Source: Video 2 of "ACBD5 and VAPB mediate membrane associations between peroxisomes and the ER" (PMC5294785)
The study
The authors ask how peroxisomes and the ER associate in cultured mammalian cells. They study a peroxisomal membrane protein, ACBD5, and an ER membrane protein, VAPB, by changing their levels and examining the organelles by light and electron microscopy.

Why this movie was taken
It is part of the live-cell imaging of peroxisome motility. Cultured human fibroblasts were co-transfected with ACBD5 siRNA, to silence ACBD5, and GFP-PTS1, a GFP carrying a targeting signal for the peroxisome matrix (green), and imaged 48 h later at 37°C. The ER is not labelled. There is a single panel; Video 1 is the companion movie of a control fibroblast. Spinning-disk confocal, 60× objective; stacks of nine planes (0.5 µm, 100 ms exposure each) were taken in a continuous stream, 250 stacks per recording. This file has 124 frames; the time between them, how the planes were combined, and the scale are not stated.

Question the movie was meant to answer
How do peroxisomes move in a fibroblast treated with ACBD5 siRNA, compared with a control cell?

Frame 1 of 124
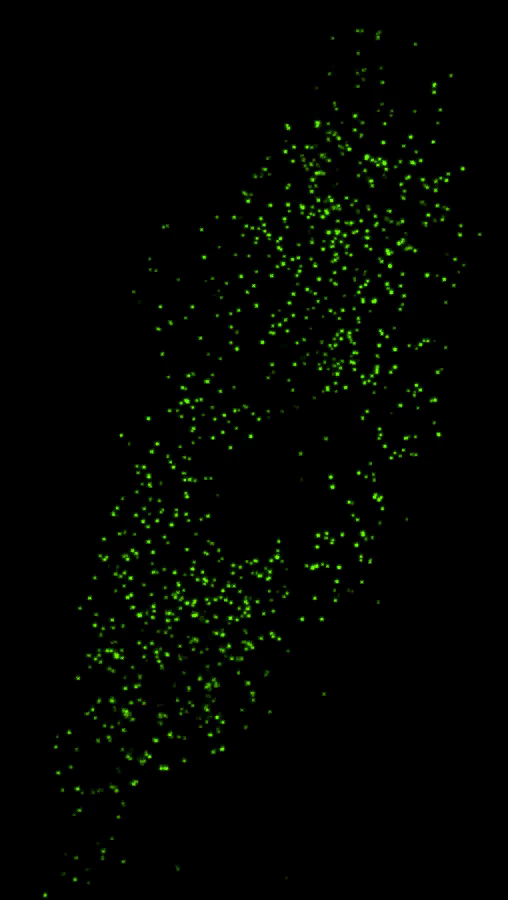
This human fibroblast holds more than 700 distinguishable peroxisomes, small single-membrane organelles that oxidise fatty acids and help make ether lipids, partly in cooperation with the ER. The receptor PEX5 normally recognises PTS1 and delivers GFP-PTS1 into the peroxisome matrix. Here nearly all the visible signal sits in discrete puncta, so import still works after ACBD5 siRNA; the background is black even between them, so a faint cytosolic pool could be hidden. In ACBD5-deficient patient fibroblasts, matrix import was also unaffected [PMC7041636].

From other work, ACBD5 in the peroxisomal membrane binds VAPB in the ER membrane through an FFAT-like motif, holding the two organelles close together. Most mammalian peroxisomes jiggle locally, while a minority make long runs along microtubules, driven by kinesin and dynein. The experiment asks whether losing this tether frees peroxisomes to move more. The ER is unlabelled, so contacts cannot be seen directly, and the puncta do not reveal how much ACBD5 remains.

At this starting point, peroxisomes fill the cytoplasm on both sides of an empty central region, probably the nucleus, and thin out toward the cell's two tapering ends. They are mostly separate and round; the short rows could be neighbours, dividing organelles or peroxisomes sharing a microtubule. They have neither collapsed around the nucleus nor gathered at the edge, but a single frame cannot show their motility.

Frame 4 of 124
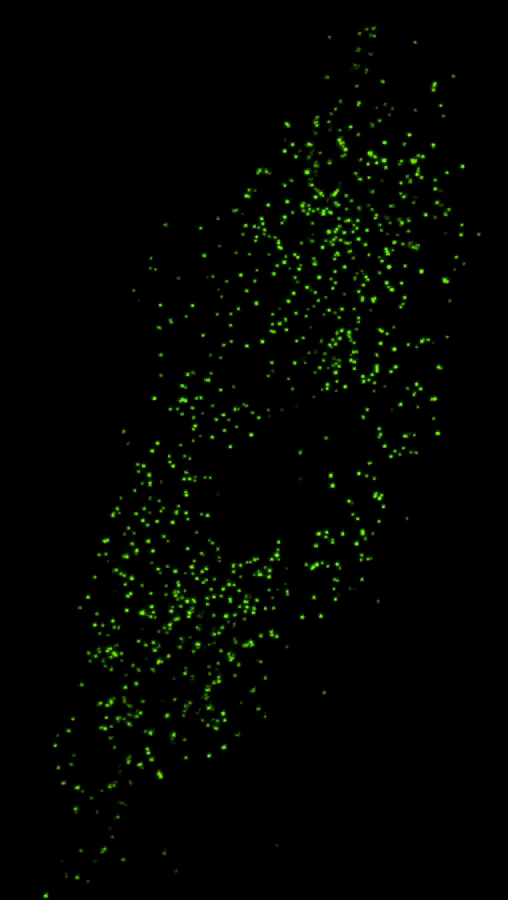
Peroxisomes are moving very unevenly across the cell. Those bordering the presumed nucleus keep their arrangement through all four frames: the row along its edge and the pairs and short rows beside it hardly change. In the lobe beyond, toward one tapering end, many neighbours rearrange from frame to frame, and some puncta look faint or stretched, as expected if an organelle moves while its stack is being collected. One close pair near the cell margin separates, closes up and turns while staying in the same area, which fits local jostling better than a directed run.

The restless peroxisomes are probably a mix of organelles pulled by microtubule motors and others shaken by the moving cytoskeleton or ER. The still ones could be held by residual ACBD5, other tethers or crowded cytoplasm. Beneath this, even the restrained peroxisomes share a small common shift toward the opposite tapering end, about a third of a peroxisome's apparent diameter by frame 4, so the stage or the whole cell is drifting slightly. That is far too little to explain the rearrangement in the restless lobe, where displacements show no common direction. Only comparison with the control can tie this mobility to ACBD5 loss.

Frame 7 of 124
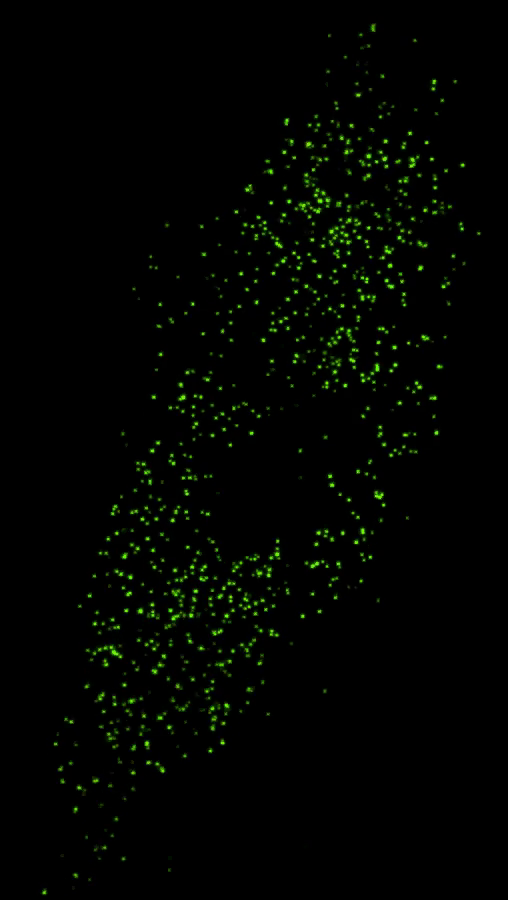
Peroxisome mobility in this cell depends on location, and the pattern now extends across both lobes. Close to the presumed nucleus the organelles still hold station, and the row along its edge is essentially unchanged. Farther toward either tapering end, neighbours rearrange so much between frames that many individuals cannot be matched. Position alone does not decide it, though: a cluster near the lateral margin stays in place while its members shift slightly, and a lone peroxisome near the opposite margin hardly moves.

Such neighbouring differences suggest local control, probably by whether each peroxisome is engaged with a motor, tethered or confined. In the restless lobe, a loose file of puncta keeps its general alignment while its spacing changes, which could reflect a shared microtubule, though none is labelled. The overall distribution holds, so this movement shuffles peroxisomes rather than shifting the population outward or inward.

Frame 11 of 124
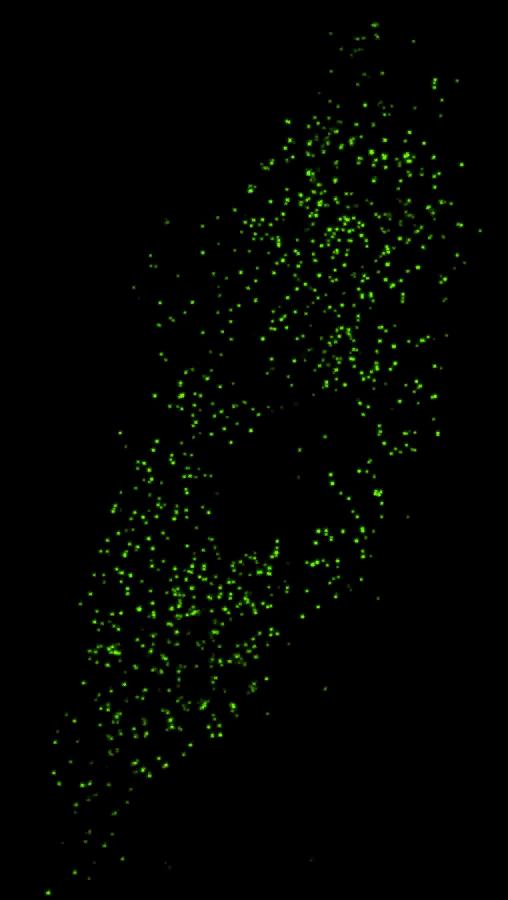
Alongside the local jostling, a few peroxisomes now show more persistent movement. In the restless lobe, one beside the cell margin appears to hold still at first, then advances along the margin toward the tapering end, with its steps becoming shorter. Keeping one heading over several frames fits a brief motor-driven run on a microtubule better than random shaking, although cytoplasmic flow or tugging by the ER could also carry it. Just beyond it, two closely apposed peroxisomes gradually draw apart, suggesting neighbours that were never firmly joined, though a late step of division cannot be excluded.

Farther inside the lobe, several peroxisomes briefly line up in a nearly continuous row, then scatter within about two frames. At least this row was therefore probably a chance or shared-track alignment rather than a dividing organelle. The row beside the presumed nucleus and the lateral cluster remain in place, so even at this ACBD5 siRNA dose many peroxisomes are still confined.

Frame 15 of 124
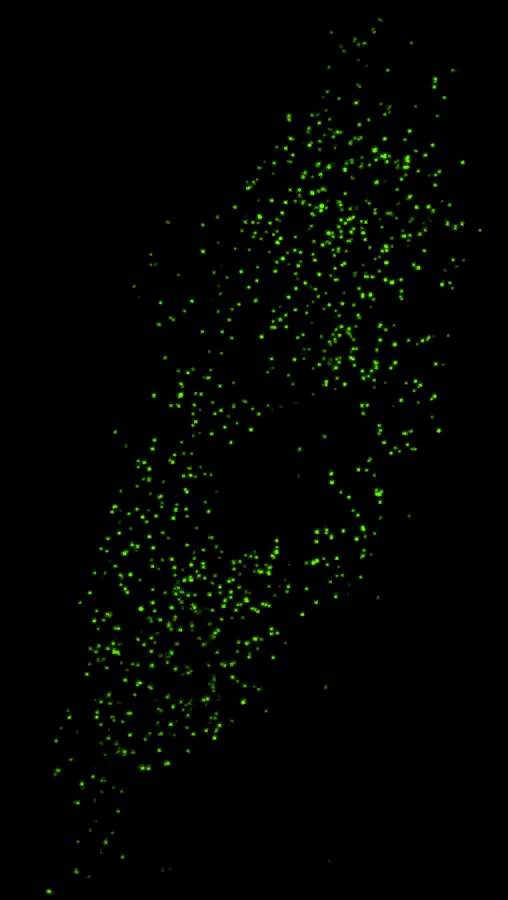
Motor-like runs and anchoring now appear side by side, even among peroxisomes sharing the same stretch of cytoplasm. In the restless lobe, one peroxisome beside the margin at first shifts only slightly, then appears to travel back along the edge toward the nuclear region in steps of similar size. That is opposite to the earlier run toward the tapering end. If both are microtubule transport, traffic there is bidirectional, as expected when kinesin and dynein both operate. Just ahead of it, a close pair at the margin hardly moves, so cytoplasmic flow sweeping everything along is a less likely explanation.

Farther toward the tip, a small marginal group goes from an open square to a tight knot, a row and then a column without leaving its place. This suggests confinement within a shared pocket or loose attachments rather than rigid linkage. A denser gathering inside the lobe also forms and disperses. The perinuclear row is still essentially fixed.

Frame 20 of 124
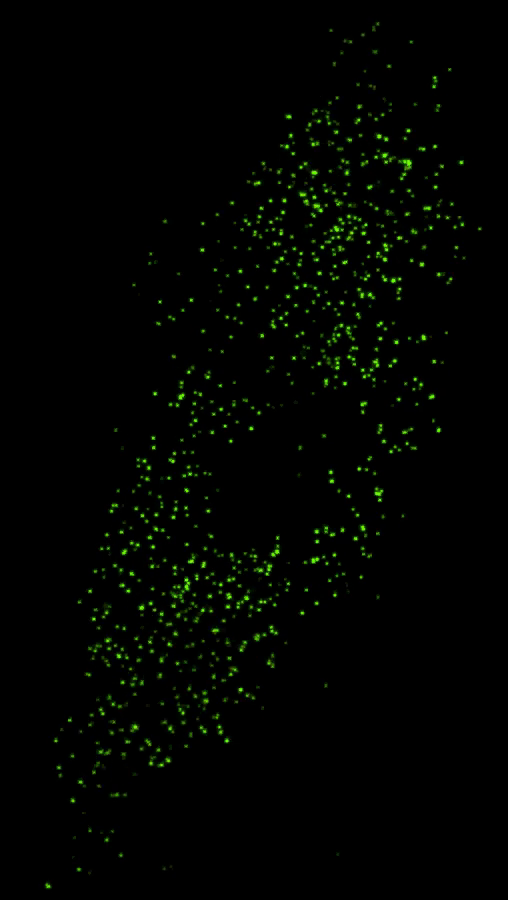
Peroxisomes are switching between rest and movement, and some are meeting without staying together. At the margin of the restless lobe, one holds its place for three frames, takes two similar steps sideways along the edge, then nearly stops. Such a pause, short burst and pause fits brief engagement with a motor, or a brief pull by the ER or actin; free diffusion would rarely give two equal steps in one direction.

Nearer the nucleus on the same side, a lone peroxisome is joined by a second. The two blend into one brighter spot, then separate within a frame. This is probably a passing contact or overlap in depth, not fusion; in other work, mature mammalian peroxisomes touch transiently without mixing their matrix proteins.

The row beside the nucleus and the faint, isolated peroxisomes over the presumed nuclear region keep their positions, so local confinement persists. The overall distribution is unchanged, and these short bursts alone cannot be attributed to ACBD5 loss.

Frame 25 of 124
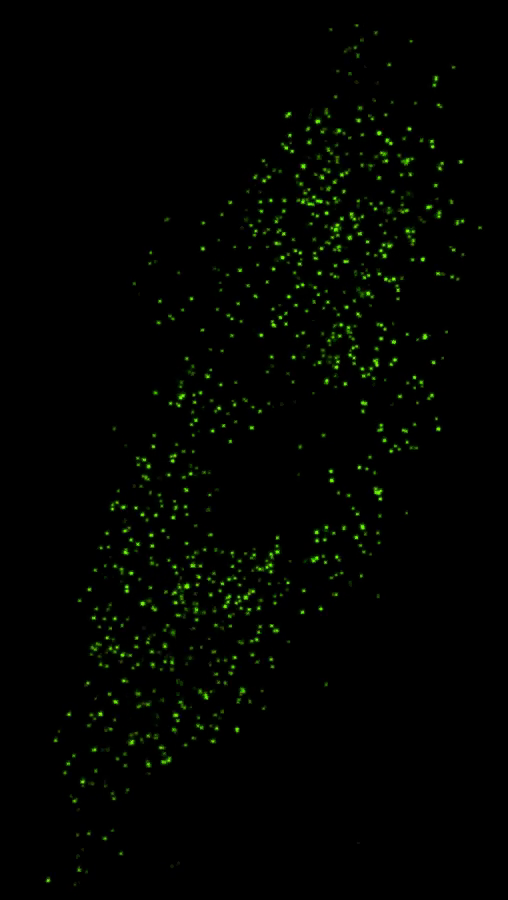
Peroxisomes are still being shuffled rather than redistributed, and one at the margin of the restless lobe now shows a slower kind of movement. It shifts outward, then turns and creeps along the edge toward the nuclear region, covering about three of its own diameters in uneven steps before almost stopping. A turning, irregular path is less clearly motor-like than the earlier runs; intermittent motor engagement, dragging by a moving ER or actin, or confined diffusion could all produce it.

Loose groupings remain short-lived. Inside the same lobe, a few peroxisomes form a short column that is gone one frame later, and in the opposite lobe a tight, bright group loosens over the interval. Neither fits stable clustering. Meanwhile the row beside the nucleus and the scattered peroxisomes along the opposite lobe's sparse flank hardly move, so restraint is not only perinuclear. Residual ACBD5, other tethers or absent motor engagement could each explain it.

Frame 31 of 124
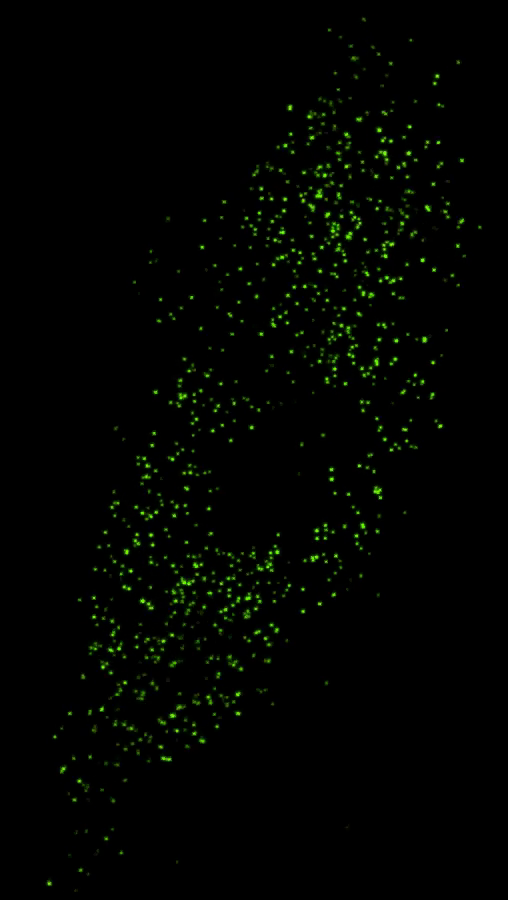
Peroxisome behaviour in this cell spans a range, with slow, sustained creep alongside anchoring and rapid shuffling. At the margin of the restless lobe, one peroxisome appears to advance toward the nuclear region at roughly half its own diameter per frame, about three diameters in all, slowing along that path at the end. Such small, same-direction steps fit local diffusion poorly. They suggest gentle pulling by slowly moving ER or actin, a motor working against a load, or local movement of the unlabelled cell edge. A compact cluster farther along the margin hardly shifts, so the whole border is not being carried inward.

Deeper in this lobe, peroxisomes gather near the margin about halfway through the interval and then spread out again, another grouping without lasting attachment. Beside the nucleus, a square of four and the short row next to it keep their geometry throughout. That persistence argues for stable local restraint, though not for which tether or barrier provides it.

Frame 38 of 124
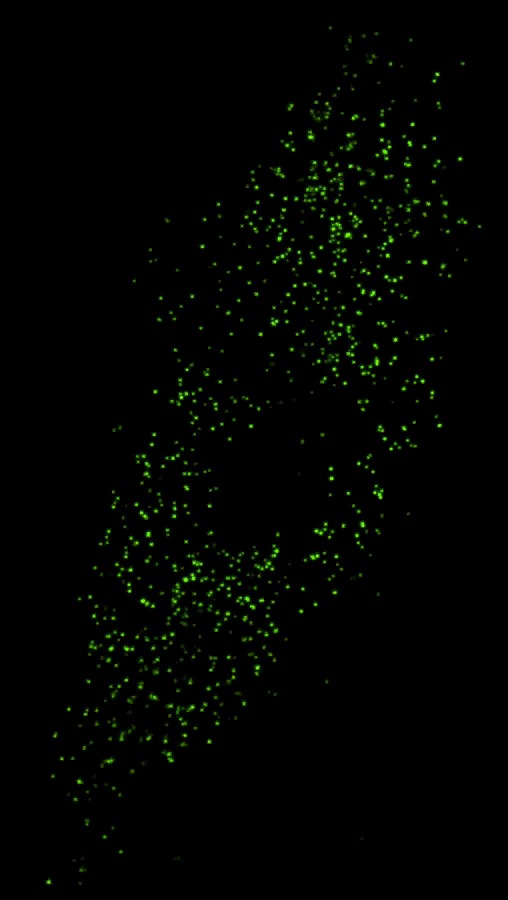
Peroxisome confinement can be rearranged locally. Beside the presumed nucleus, the square of four that had kept its shape now gives way: after a slight shift of one corner around frame 32, another member moves by nearly two diameters between frames 34 and 36 to lie beside its bright neighbour, and the group stays in the tighter arrangement. The short row next to it does not follow. A move over two frames between two resting positions suggests a brief tug by a motor or the ER, or release from one attachment and capture at another; rotation of the group in depth could look similar. The earlier impression of lasting restraint there therefore holds only for some members.

Conversely, a short diagonal row of three on the flank of the restless lobe keeps its spacing throughout, while peroxisomes deeper inside form a row that is gone one frame later. A lone peroxisome at the far tapering tip also stays put. Anchoring thus persists from nucleus to periphery despite siRNA treatment, by a mechanism these frames cannot identify.

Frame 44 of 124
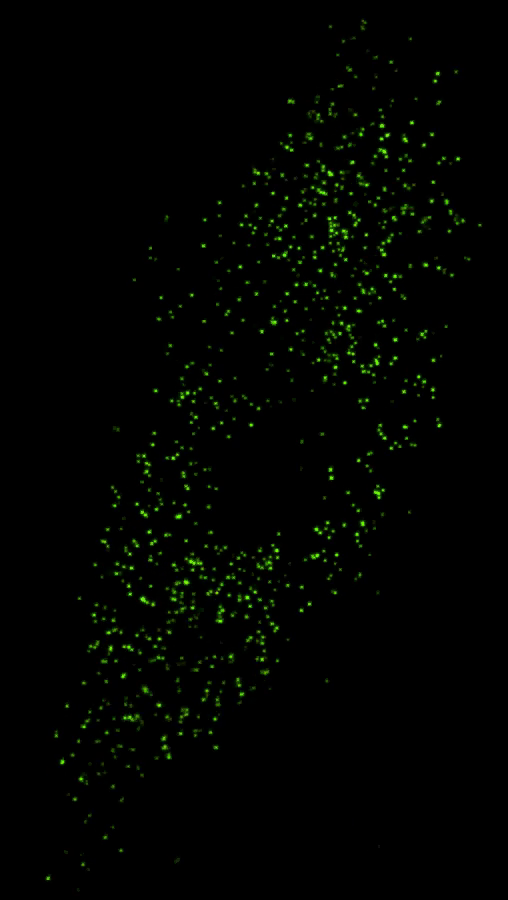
Peroxisomes are still moving through brief meetings and local exchange, but one group beside the presumed nucleus lasts longer than earlier gatherings. At the nuclear side of the restless lobe, a bright peroxisome or close pair appears to shift toward neighbours over about three frames, and the resulting tight group holds to the end. A short directed pull followed by capture would fit; the dense surroundings make individual identities uncertain, and organelles overlapping in depth could look the same. Closeness does not show that their membranes are attached.

Farther out, a loose file keeps roughly its alignment for several frames although its members' spacing changes, then loosens, as peroxisomes sharing a microtubule or an ER-bounded corridor might behave. At the margin toward the tip, a small group turns from a row into a column without leaving its place, another case of mobility within confinement. The diagonal row of three and the row along the nucleus remain fixed, so restraint still differs sharply between neighbours.

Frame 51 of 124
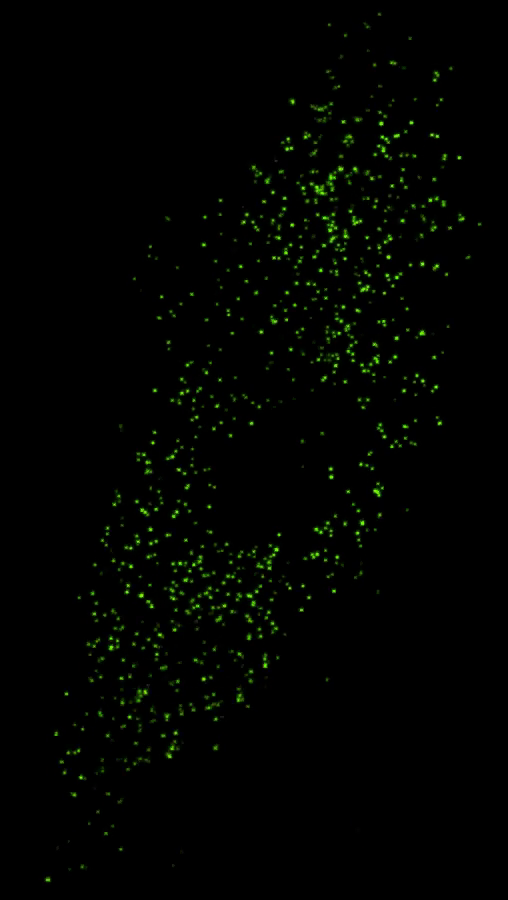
Peroxisomes continue to exchange neighbours, and the tight group that had formed on the nuclear side of the restless lobe now disperses. It holds its shape for about three frames, then its members spread out among their neighbours. Any capture there was therefore temporary, and stable attachment between its members is unlikely. Another gathering forms at the lobe's flank around frame 49, stretches into a short file, then becomes a compact column. This suggests peroxisomes meeting on a shared track or in a shared pocket, though identities are uncertain.

Farther along that margin, an isolated peroxisome creeps slightly outward over several frames, then returns close to its starting point in a single larger step. Such a slow excursion and quick return fits an elastic attachment, or a brief motor or ER pull, though confined diffusion could do the same.

Peroxisomes along the nucleus remain nearly fixed, and the overall distribution is unchanged. The siRNA-treated cell still combines local mobility with strong restraint.

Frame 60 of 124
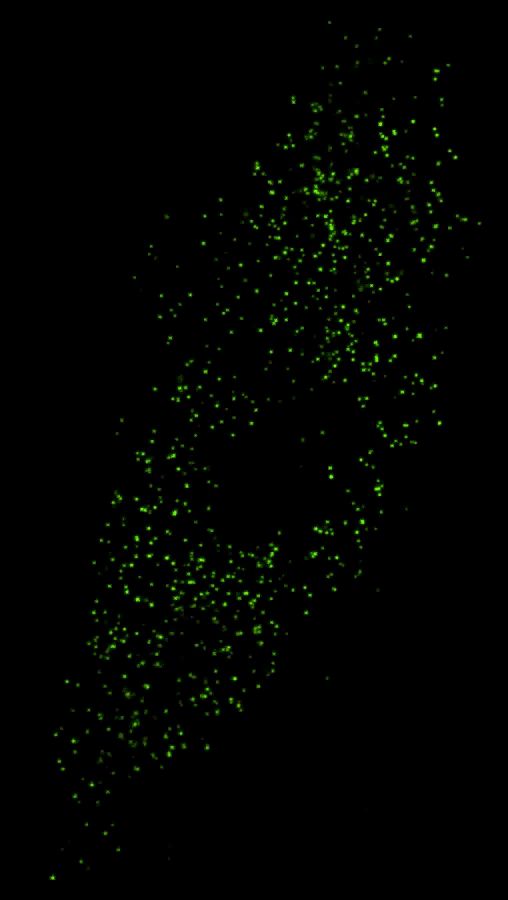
Peroxisomes inside the restless lobe are gathering more than once in roughly the same place, with no sign that they stick together. A loose group there draws into a column around frames 53–54, becomes a tight knot at frame 57 and is open again by frame 59. Repeated gathering suggests a local feature such as crossing microtubules or a pocket between ER sheets, though membership is uncertain and overlap in depth would contribute.

The compact column on the flank has already broken up by frame 53, making lasting attachment between its members unlikely. The isolated marginal peroxisome steps inward by one to two diameters, then wobbles about its new position, as if its confinement had been reset. Even the previously stationary one at the tapering tip ends about a diameter nearer the cell body, through a small pull or slight retraction of the tip.

Peroxisomes along the nucleus remain fixed, so restraint is still local.

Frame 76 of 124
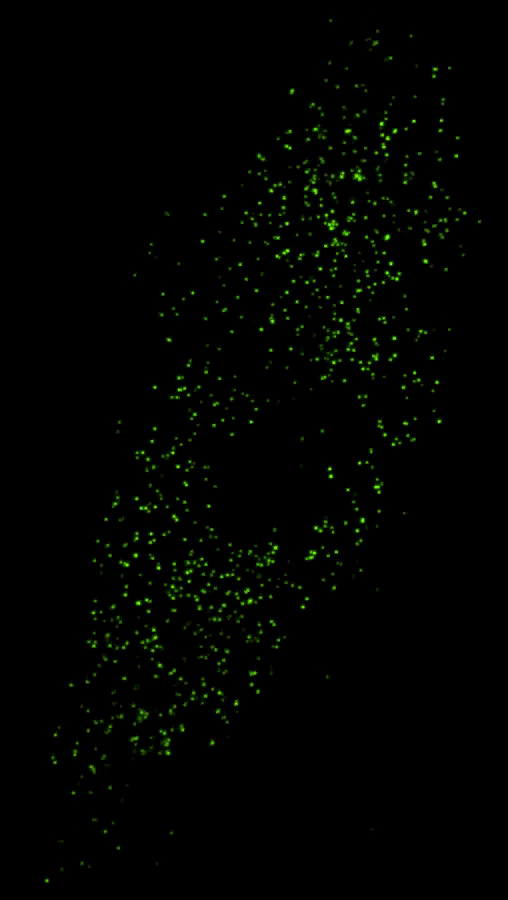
Peroxisomes keep returning to the same parts of the restless lobe, which strengthens the idea that local structure shapes their traffic. In its outer part, a loose group tightens around frame 68, opens by frame 71 and is compact again at frames 73 and 76, while a second group gathers at the nearby margin. Crossing microtubules or a pocket in the ER could favour such meetings, but the members may change between them, and overlap in depth could exaggerate their closeness.

The isolated marginal peroxisome stays near its new position until about frame 73, then shifts outward by roughly a diameter, so its reset confinement is again loose. The one at the tapering tip ends about a diameter farther out, largely reversing its earlier shift; that now looks more like confined wobble than lasting retraction of the tip.

Peroxisomes beside the nucleus remain nearly fixed and the overall distribution holds, so mobility after ACBD5 siRNA is still mostly local exchange without net outward or inward transport.

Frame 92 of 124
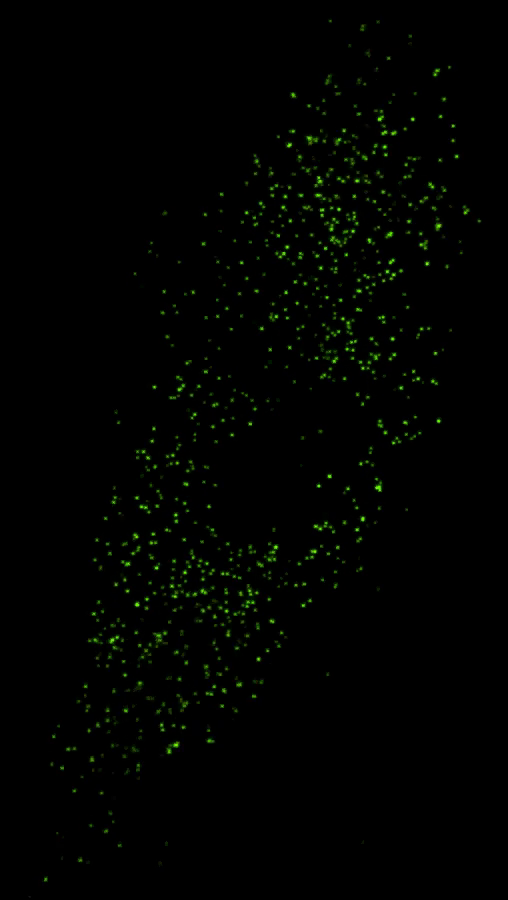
Peroxisomes that had gathered in the outer part of the restless lobe disperse again, so their meeting was temporary: the inner group is already loose by frame 79. At the nearby margin the grouping loosens too, but two or three peroxisomes stay close to the site through most of the interval, and at frame 92 they form a compact, bright group again. That looks like residents shifting within a shared pocket as much as new arrivals meeting there; neither reading requires them to stick together.

At the edge of the presumed nuclear region, a pair that had rested together separates. The two overlap at frame 77; by frame 78 one has swung past its partner, moving about two diameters, and it then creeps on in the same direction until about frame 84. In all it travels some five diameters, coming to rest about four diameters away, while the partner stays where it was. A brief pull by a motor or the ER, slower dragging and renewed confinement would fit, so even quiet regions permit release of single peroxisomes.

The isolated marginal peroxisome ends near its frame 76 position, and the one at the tapering tip hardly moves. Their earlier excursions are therefore not accumulating into transport, and the population as a whole still shows neither perinuclear collapse nor outward drift.

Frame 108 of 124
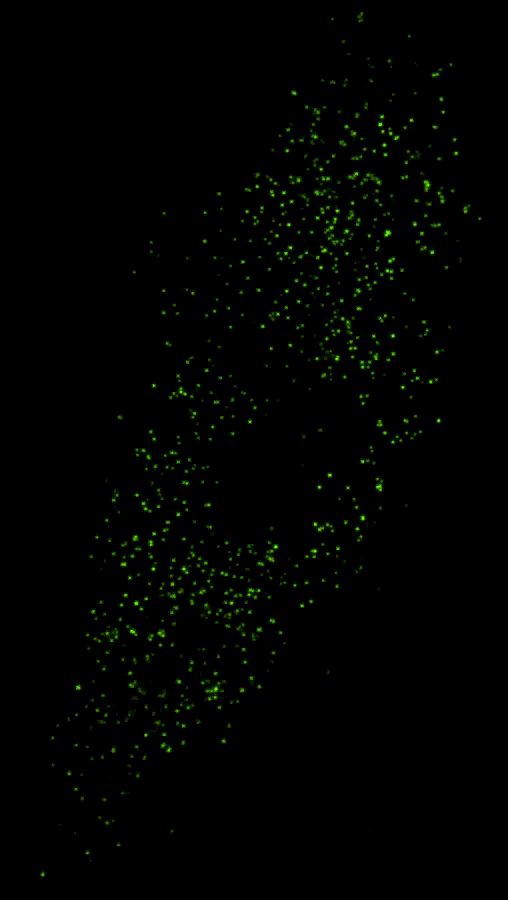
Peroxisomes in the restless lobe again gather briefly, now at a second favoured place nearer the nucleus, on the lobe's flank. A tight short row stands out there at frame 103, is looser at 105 and becomes a compact knot by 108. Converging on a shared track or a pocket in the ER would fit, although membership is uncertain and overlap in depth may contribute. Toward the tip, the marginal group opens by frame 95, stretches into a column, tightens again around frames 100–103 and is loose at 108.

The isolated marginal peroxisome wobbles in place, swings inward by about two diameters at frames 101–102 and returns, then shifts outward by two to three diameters over frames 105–108. Excursions in both directions from one resting area fit a loose attachment that is tugged now and then. In the process leading to the tapering tip, a peroxisome that had kept to one small area since the start shifts about three diameters toward the cell body between frames 100 and 105, as if its confinement had loosened.

The short row beside the nucleus keeps its place and the overall distribution holds, so mobility remains local and uneven. Whether it exceeds that of a control cell cannot be judged from this cell alone.

